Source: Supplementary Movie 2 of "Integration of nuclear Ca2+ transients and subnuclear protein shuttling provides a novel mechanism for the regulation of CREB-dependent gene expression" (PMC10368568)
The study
The authors work mainly with cultured rat hippocampal neurons and image where Jacob, a protein that carries signals from NMDA receptors to the nucleus, sits inside the nucleus. They ask how this relates to neuronal activity and nuclear calcium.

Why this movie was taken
It is part of the basic description of Jacob in living neurons under basal glutamatergic transmission, with no stimulation. The neuron expresses Jacob fused to GFP, the only marker. It is shown as one panel in a false-colour intensity scale (bar at right: black/blue low, yellow/white high). Confocal time-lapse of a single focal plane through the nucleus; the paper measures the nuclear rim (nuclear lamina) and the nuclear interior. The printed clock runs from 0 to 158 s over 80 frames, so about 2 s apart if evenly spaced. Scale bar probably 10 µm, as in the matching figure; not stated for the movie.

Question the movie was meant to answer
Does the Jacob-GFP signal at the nuclear rim and in the nuclear interior stay steady or change over time without stimulation, and if so, how and when?

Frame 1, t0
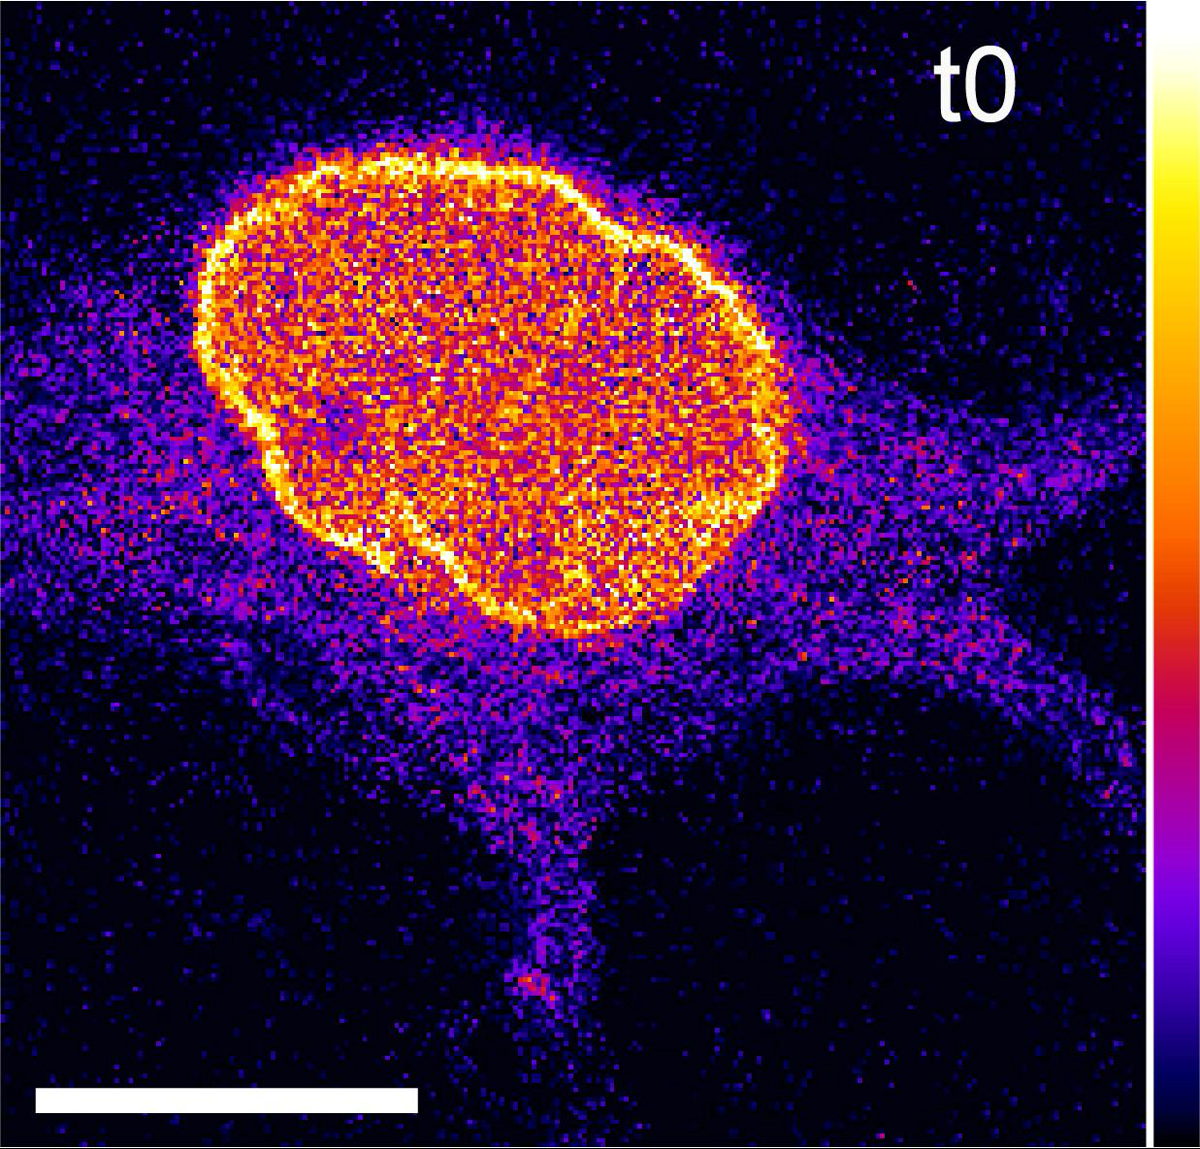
This hippocampal neuron keeps most of its Jacob-GFP in the nucleus, while the soma and the bases of its dendrites hold only a weak, diffuse pool. From other work, Jacob is a messenger between NMDA receptors and transcription: synaptic or extrasynaptic receptor activity releases it from distal sites, importins link it to the motor dynein for transport along dendrites and then through nuclear pores, and in the nucleus it influences CREB-dependent gene expression (PMC8662305). Inside, it can bind LaminB1 at the inner nuclear membrane, an association known to be transient (PMC7802242), or occupy the nucleoplasm. The experiment asks whether the balance between these two pools holds or shifts within minutes when only ongoing network transmission, with no added stimulus, drives the cell.

At t0 the lamina-associated pool is strong: Jacob traces a thin, nearly continuous rim about one and a half times as bright as the interior, consistent with binding sites concentrated at the nuclear periphery. The nucleoplasm also holds substantial Jacob, without obvious large clusters; its fine grain is largely detector noise. One dimmer patch may be a nucleolus that excludes the protein. Where the rim doubles or broadens along the lower nucleus, the envelope probably folds or slants through the focal plane. Overexpression may enlarge the nuclear pool, and a single frame cannot reveal exchange between compartments.

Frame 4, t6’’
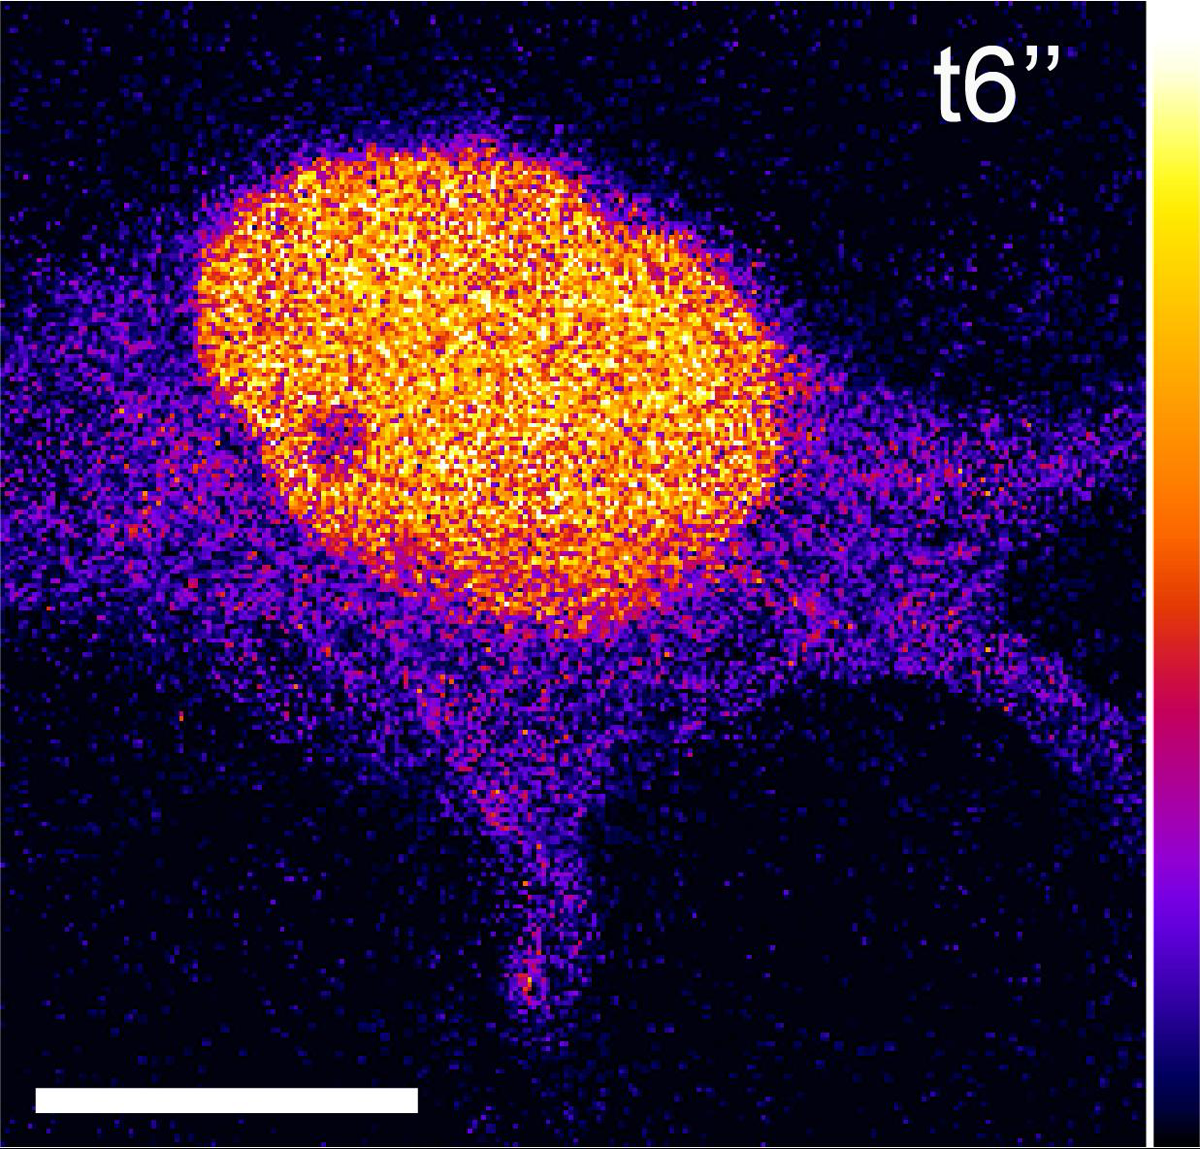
Jacob abruptly lets go of the nuclear lamina and spreads through the nucleoplasm. The rim stays bright up to 4 s, then by 6 s it is gone around the whole circumference, including the fold along the lower nucleus, while the interior brightens by about a third. The soma and dendrites keep the same weak Jacob signal, which could not supply a gain this large without dimming, so this looks like redistribution within the nucleus rather than import. A protein freed from the rim could plausibly diffuse across the nucleus in 2 s. The upper outline holds almost exactly. Only the lower margin dims and pulls in by up to about 0.4 µm (if the bar is 10 µm), as expected where a slanted envelope contributes lamina-bound Jacob but little nucleoplasm. A focus shift is less likely, since an optical section through the nuclear cap should shrink the outline more widely.

Such synchronous release suggests a signal reaching the entire lamina at once, probably a nuclear calcium rise from a spontaneous synaptic burst, though calcium is not imaged here. In hippocampal neurons, somatic calcium rises do spread freely into the nucleus (PMC1950097). The dim patch now stands out as Jacob fills the nucleoplasm around it, which supports a nucleolus that excludes the protein.

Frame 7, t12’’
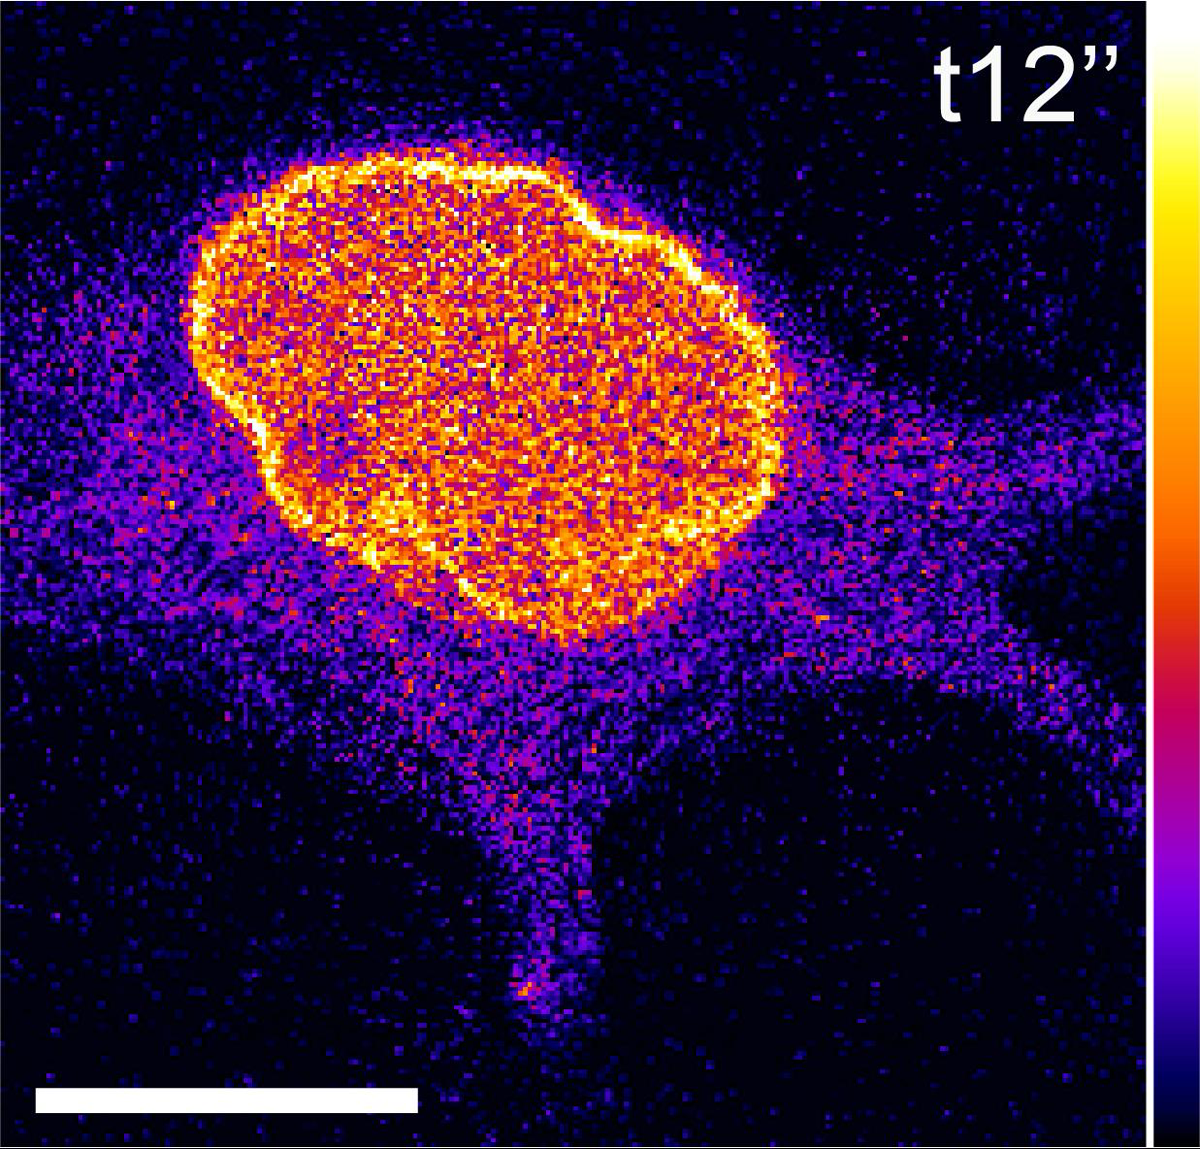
Jacob rebinds the nuclear lamina, so the release was a reversible pulse. At 8 s the rim is already returning in stretches, including along the lower fold. It is nearly continuous by 10 s and strong again at 12 s, while the nucleoplasm dims. The weak Jacob signal in the soma and dendrites barely changes, which again favours exchange between two nuclear pools over import or export.

Jacob leaves within about 2 s but takes roughly 4 to 6 s to return. Diffusion across the nucleus should be quicker than that, so either the rebinding itself or the fading of the releasing signal probably sets the pace. A nuclear calcium transient that rises fast and clears slowly would fit, although calcium is not measured here. The rim and fold reappear in their old places, suggesting that the lamina stayed intact and only Jacob's attachment changed. A brief focus shift cannot be fully excluded, but the steady upper outline and graded return make it less likely. The presumed nucleolus loses contrast but stays faintly visible as the surrounding nucleoplasm loses Jacob.

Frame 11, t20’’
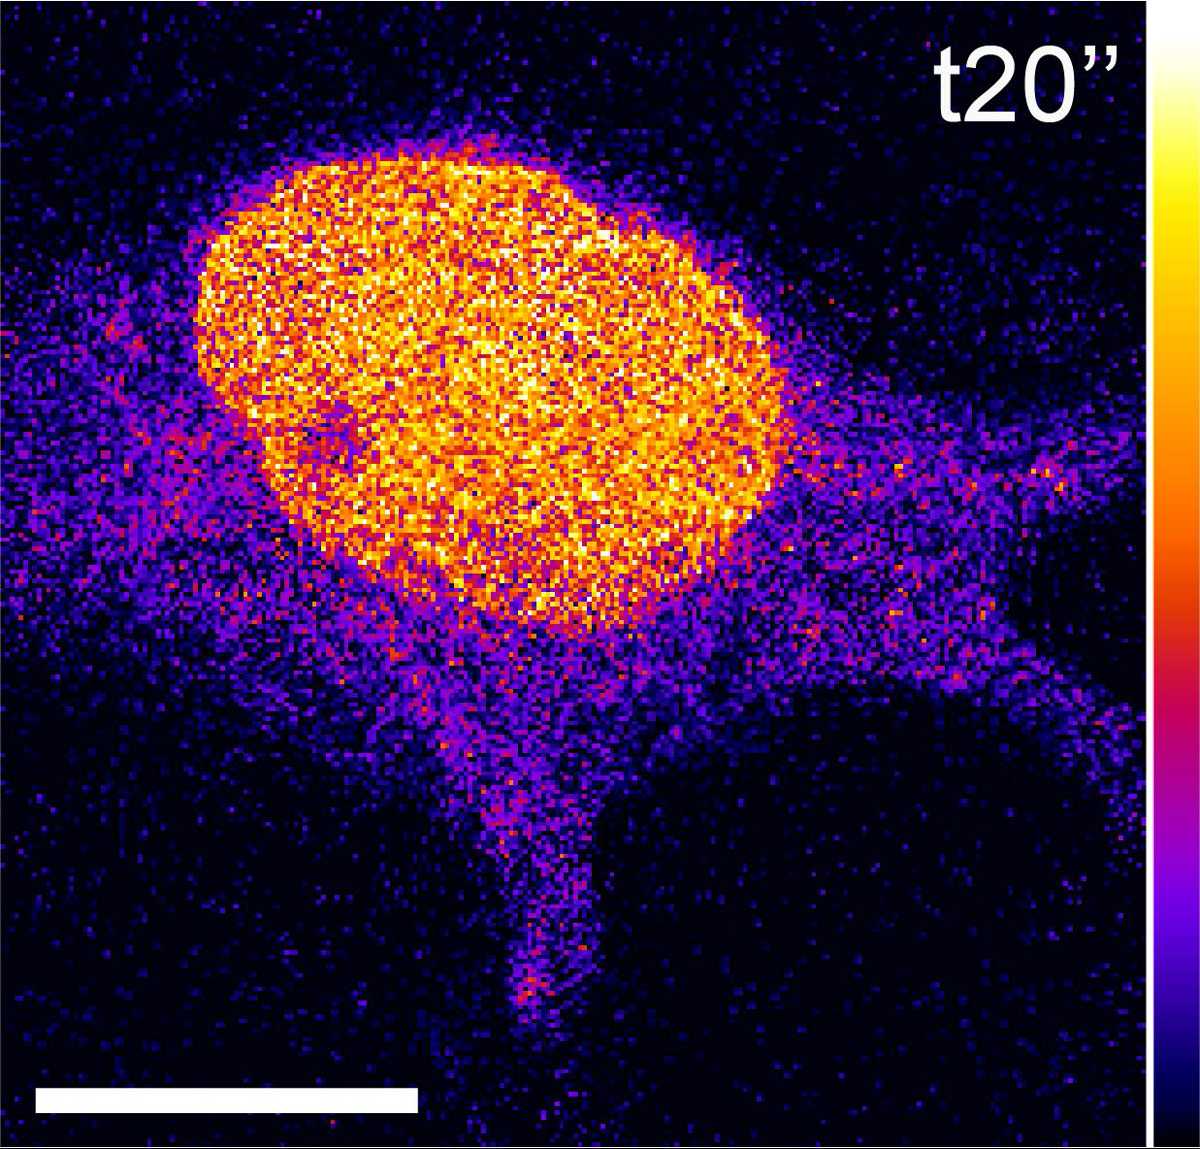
Jacob detaches from the lamina a second time, about 14 s after the first release, so the cell is repeating a cycle rather than showing a one-off event. Between 12 and 18 s the lamina-bound pool holds nearly steady and the nucleoplasm stays comparatively dim. There is no gradual loss beforehand: the rim is still strong at 18 s, and by 20 s nearly all of it is gone around the nucleus, with only faint traces along the fold and parts of the rim, while the interior brightens.

A stable bound state broken by an abrupt, nucleus-wide release suggests a discrete trigger. Cultured hippocampal networks fire spontaneous bursts that engage much of the network together (PMC4320829), so a burst-driven nuclear calcium transient is a plausible cause, though neither is recorded here. The weak somatic signal and the nearly unchanged outline again favour exchange within the nucleus, with recurrent focus jumps a less likely alternative. The presumed nucleolus stands out again as Jacob surrounds it.

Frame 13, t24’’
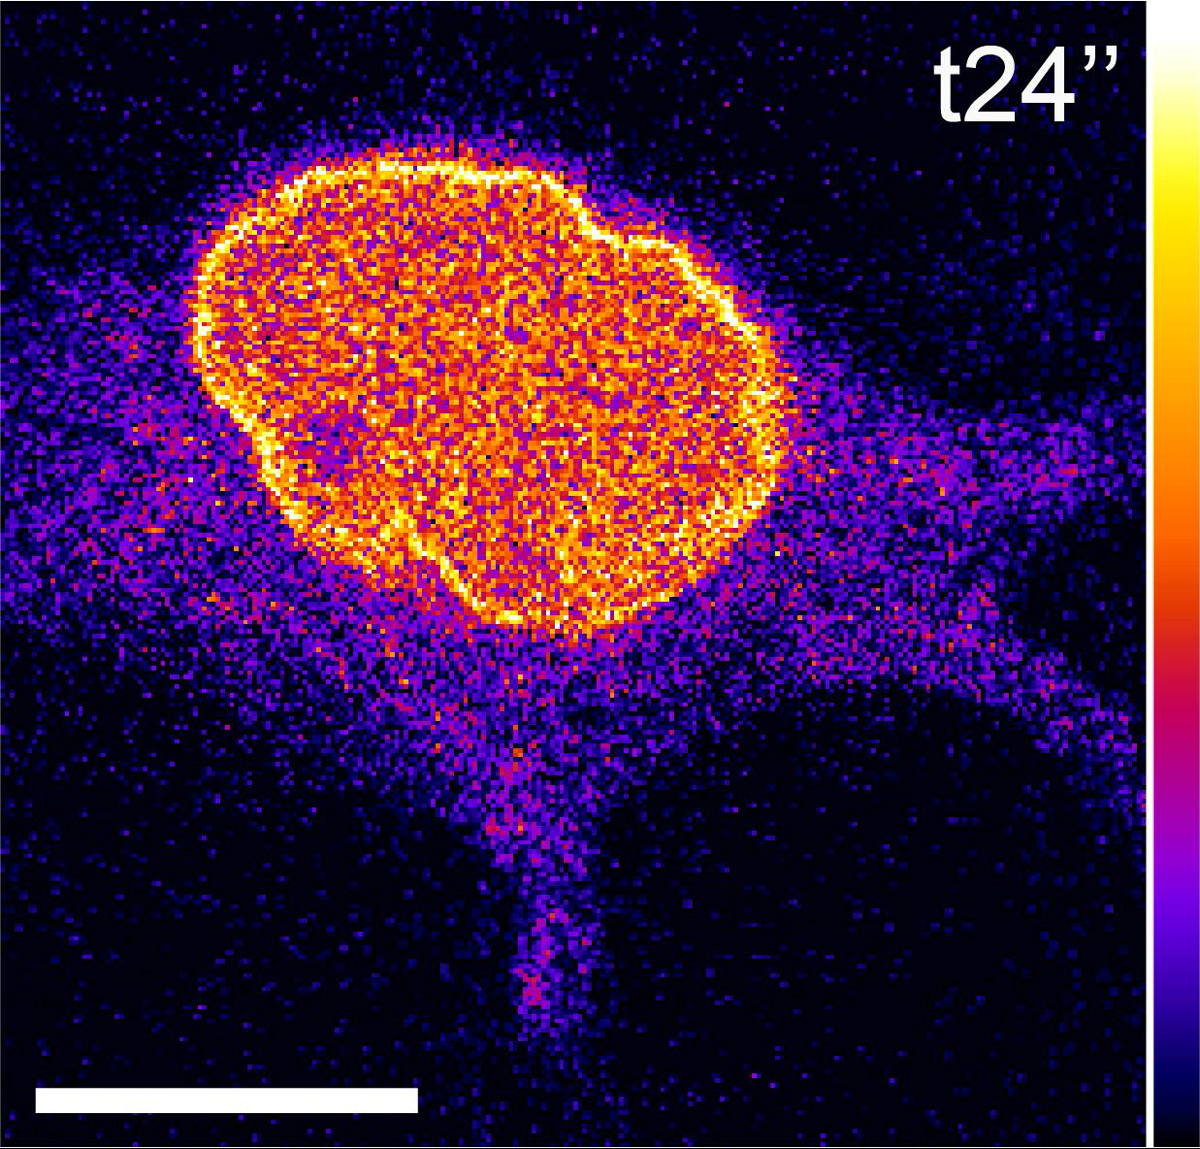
Jacob rebinds the lamina again, bringing a second cycle of release and return close to completion. By 22 s the rim is already nearly continuous, and by 24 s it is strong around most of the nucleus, with the fold sharply drawn again, while the nucleoplasm dims in step. The weak pool in the soma and dendrites hardly changes, as expected if the same molecules shuttle between two nuclear states.

Most of this recovery takes about 4 s, against 4 to 6 s the first time, and it starts from faint traces of Jacob still present along the fold and parts of the rim at 20 s. Either this release was slightly less complete, perhaps because the trigger was weaker, or the frame caught rebinding just as it began; 2 s sampling cannot separate these. Both fit a calcium-like signal that decays and lets binding recover, though that driver remains a guess. The return to the same sites suggests that the lamina's capacity to hold Jacob survives each cycle.

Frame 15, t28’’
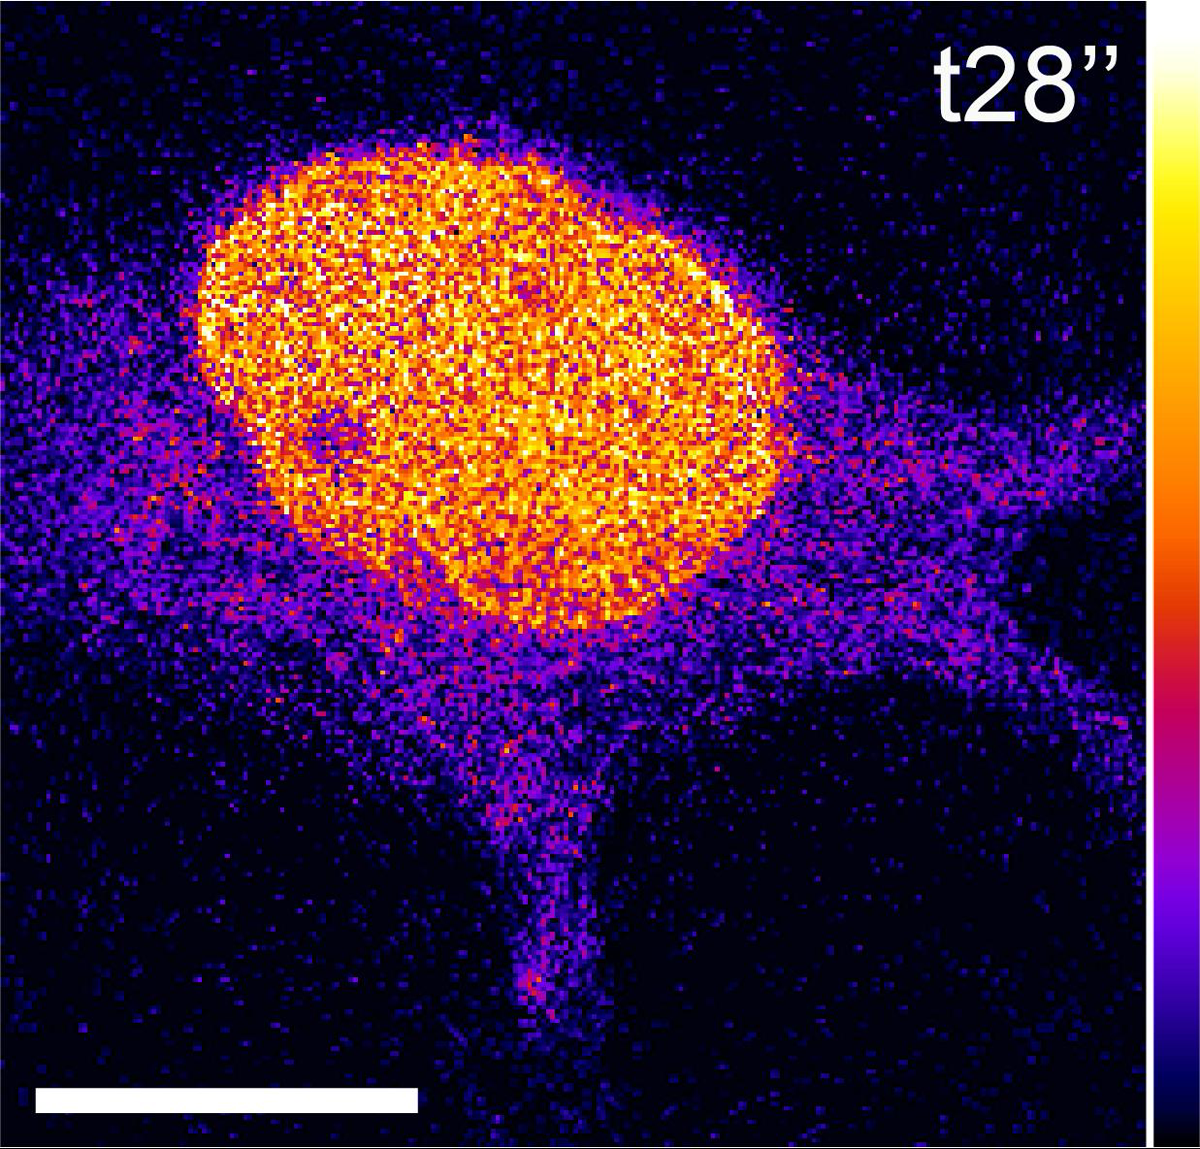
Jacob leaves the lamina a third time, only about 8 s after the second release, against 14 s between the first two. Such uneven spacing fits spontaneous network bursts better than a fixed-period oscillator inside the nucleus, although three events are few and neither firing nor calcium is recorded. At 26 s the lamina-bound pool was strong and nearly continuous, with the nucleoplasm dimmer than at 24 s, so the second recovery was essentially complete about 6 s after the release was seen. Jacob thus needs little time back at the lamina before it can be released again.

By 28 s the rim and the fold have lost most of their enrichment, to about the same degree as at 20 s, with faint traces left along the envelope toward the dendrites, and Jacob fills the nucleoplasm. The presumed nucleolus stands out clearly, and a smaller dim spot near the upper nucleus may be a second one. The somatic and dendritic pools hold roughly steady, again favouring redistribution within the nucleus.

